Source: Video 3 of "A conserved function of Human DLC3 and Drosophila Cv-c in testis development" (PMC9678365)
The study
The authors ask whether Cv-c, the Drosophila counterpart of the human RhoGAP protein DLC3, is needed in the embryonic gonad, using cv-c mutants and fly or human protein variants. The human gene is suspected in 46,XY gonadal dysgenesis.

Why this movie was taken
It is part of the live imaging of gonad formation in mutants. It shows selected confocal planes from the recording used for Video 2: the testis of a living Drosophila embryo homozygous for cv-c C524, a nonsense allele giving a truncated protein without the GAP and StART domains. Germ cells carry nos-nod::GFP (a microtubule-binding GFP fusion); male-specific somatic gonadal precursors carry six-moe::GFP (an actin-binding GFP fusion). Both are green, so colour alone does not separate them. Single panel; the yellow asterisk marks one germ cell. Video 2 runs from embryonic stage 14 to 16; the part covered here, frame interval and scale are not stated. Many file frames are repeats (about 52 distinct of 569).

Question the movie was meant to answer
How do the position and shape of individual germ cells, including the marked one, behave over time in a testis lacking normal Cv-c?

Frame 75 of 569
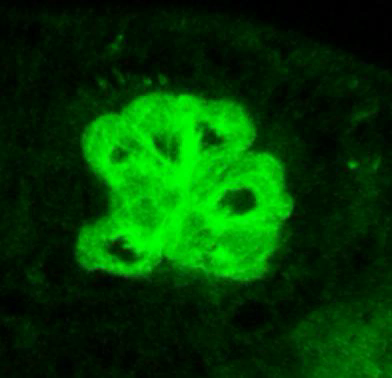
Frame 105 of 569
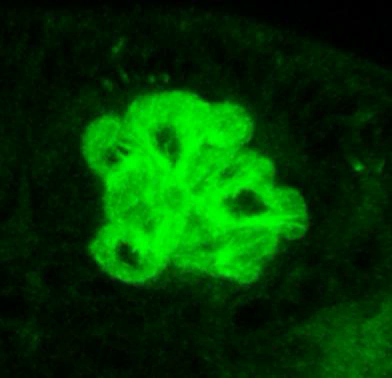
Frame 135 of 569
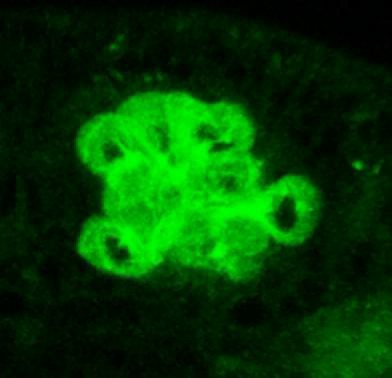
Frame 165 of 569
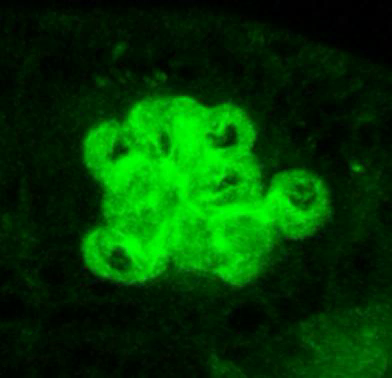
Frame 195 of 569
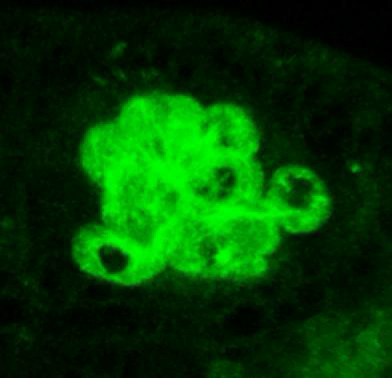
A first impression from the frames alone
Entry of the dark (probably nuclear) region into the knob separates the successful exit from the abortive one. Seen: both cells form a blunt knob beyond a waist. In the marked cell the nub (75) becomes a knob (96-105), the dark region moves through the neck (128) and sits inside the knob (135), and the cell then stays outside. In the second cell a similar knob is present at 191 with the dark region drawn toward it but not in it, and the knob is gone by 195, so it is lost far faster than the first knob grew. Inference: knobs may be cheap, reversible bleb-like events, and passage of the nucleus through the gap may be the step that commits a germ cell to leaving. Excess Rho1 activity without Cv-c could raise the rate of such attempts. Only two events are available, the dark region is not proven to be the nucleus, and focus may contribute.

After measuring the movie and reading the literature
Bulge precedes nucleus; commitment step not shown
In one mutant fly embryo testis, one germ cell leaves by pushing out a blunt bulge into which its dark, probably nuclear, core then moves, but the single neighbour said to have failed largely keeps its front edge and stays bulging, so nuclear entry is not shown to be the committing step.

The test the claim needs, nuclear position against outcome over many germ cells, cannot be run here: one embryo, one marked exit, one comparison cell, one colour. The commitment idea is therefore untested as cause, and its only contrast case does not hold up.

What is seen. Video 3 has 38 time points of 15 file frames. In 1 of 1 marked cell a nub (75) becomes a rounded knob (90-105); the dark centre straddles its base at 120, is inside at 135, and the cell stays out. The dark centroid moves 240, 238, 248, 278, 286 px at 75-135. Cytoplasm leads and the probable nucleus follows by two to three intervals. That it is the nucleus is inferred from the unlabelled centres of fixed germ cells.

The comparison. Frames 191 and 195 are adjacent time points, so 'lost far faster' is unresolved. The second cell's edge is at x=81 before the knob, 70 with it, 72 when it is 'gone', 64 next, then 73. The notch vanished while most of the front stayed. Against this reading, 18-28% of the sampled knob thickness was lost at 195, the dark centre moved 111, 113, 101, 111 rather than steadily, and its dark area jumped at 180. A quarter of the dark area lay past the former waist position at 210, but a whole-cell shift could explain that. So clear abortive exits: 0 of 1; partial withdrawal remains possible.

Video 2 is the same recording, 19 of 19 tested time points matching. It shows the notch too, and later a pear-shaped cell hanging out at that site, which then becomes smaller or hidden. It adds no independent repeat. The control showed no knob in 16 sampled frames.

Mechanism. A tight gap is not shown: the marked cell's outline has almost no waist at crossing and one afterwards. The Rho1 suggestion is untested here and runs against the paper, where GAP-dead cv-c7 gives no extrusion and extrusion persists in Rho1 cv-c double mutants.

The paper reports extrusion, more blebbing cells, broken actin at blebs and gaps in the matrix, but in the passages and figures opened not the knob-then-nucleus order. Several figures, mainly of fixed tissue by caption, were not opened. Cytoplasmic flow into germ cell blebs and a nucleus trailing in confined leukocytes are known. What is left is the order of events in one cell: an ordinary new example of a known kind of movement.

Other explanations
Not mutually exclusive; probabilities are judgements.
1. Nuclear passage is the committing step (about 0.08). For: 1 of 1 marked cell stays out after the dark region enters; in the second cell the dark region is not clearly inside the knob at 180. Against: the only contrast cell did not clearly abort. With one event per outcome, order cannot be told from cause: any cell that leaves must at some point move its nucleus out.
2. The second knob is a real bleb that partly retracted, as the reader says in a weaker form (about 0.3). For: 18-28% of the sampled knob lost in one interval; notch lost; edge back at 225. Against: front only 2 px back at 195 and further out at 210. This does not by itself support commitment by the nucleus.
3. Focus or plane selection alone makes the knob come and go (about 0.1). For: dark area nearly doubles at 180. Against: notch and front column also in Video 2, which looks like a projection.
4. The 180 knob belongs to another cell (about 0.05). For: one colour for all cells; knob dimmer than body. Against: signal and outline continuous with the cell.
5. Excess Rho1 drives the attempts (about 0.05). Untested in this movie. Against: GAP-dead cv-c7 gives no extrusion, and extrusion persists in Rho1 72R cv-c M62 double mutants; blebbing rate itself was not reported for those genotypes in what I read.
6. A tight gap is the obstacle. Untested: the gap inside the bright gonad cannot be seen, and the outline has almost no waist at 120.

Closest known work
NEAREST: PMC9678365 (source; passages and four figures opened). Same embryo; extrusion and blebbing reported. Left as new: only the order, knob first and dark region two to three intervals later, in 1 cell.
PMC6391022 (passages opened): zebrafish germ cells; cytoplasm flows into a growing bleb while the back retracts. Same: blunt front filled by cytoplasm. Differs: fish, migrating cells, no exit from a gonad.
PMC12307229 (passages opened): leukocytes in dense surroundings keep the nucleus behind and dilate a path for it. Same: nucleus follows. Differs: cell type; actin mechanism measured.
PMC12867410 (passages opened): review; its reference list includes a paper titled as nuclear deformability being rate-limiting in 3-D migration. Same: general idea. Differs: not germ cells.
PMC10110502 (passages opened): slightly raised RhoA activity evens out ezrin in fish germ cells, where ezrin-type linkers could inhibit blebbing; does not favour 'more Rho, more blebs'.
PMC8260996 (passages opened): germ cell migration review; no nuclear commitment step in passages read.
PMC1885258 (search result only, a check, not opened): live imaging of Drosophila gonad formation.

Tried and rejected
Knob at 180 as plane selection alone: rejected because the notch is also in Video 2. Drift: gonad-core shift 0.2 px or less at 165-225 (up to 2.6 px at 135-150); the background drift of exactly 0 may reflect the fixed mask and was not relied on. First alignment of Videos 2 and 3 returned nothing; repeated successfully. Video 2 left-edge positions were not used: threshold 60 is contaminated by a neighbour, and threshold 90 gives an edge at 125 at both 165 and 180 although the nearby column is empty at 165, so it also appears contaminated; column thickness was used instead. The dim pear-shaped object at the exit side in Video 2 (about frames 753-977) could be another cell, somatic cells or the marked cell out of plane; unresolved. My earlier wording that the comparison cell never retracted and that its dark region moved steadily outward was too strong and is withdrawn.

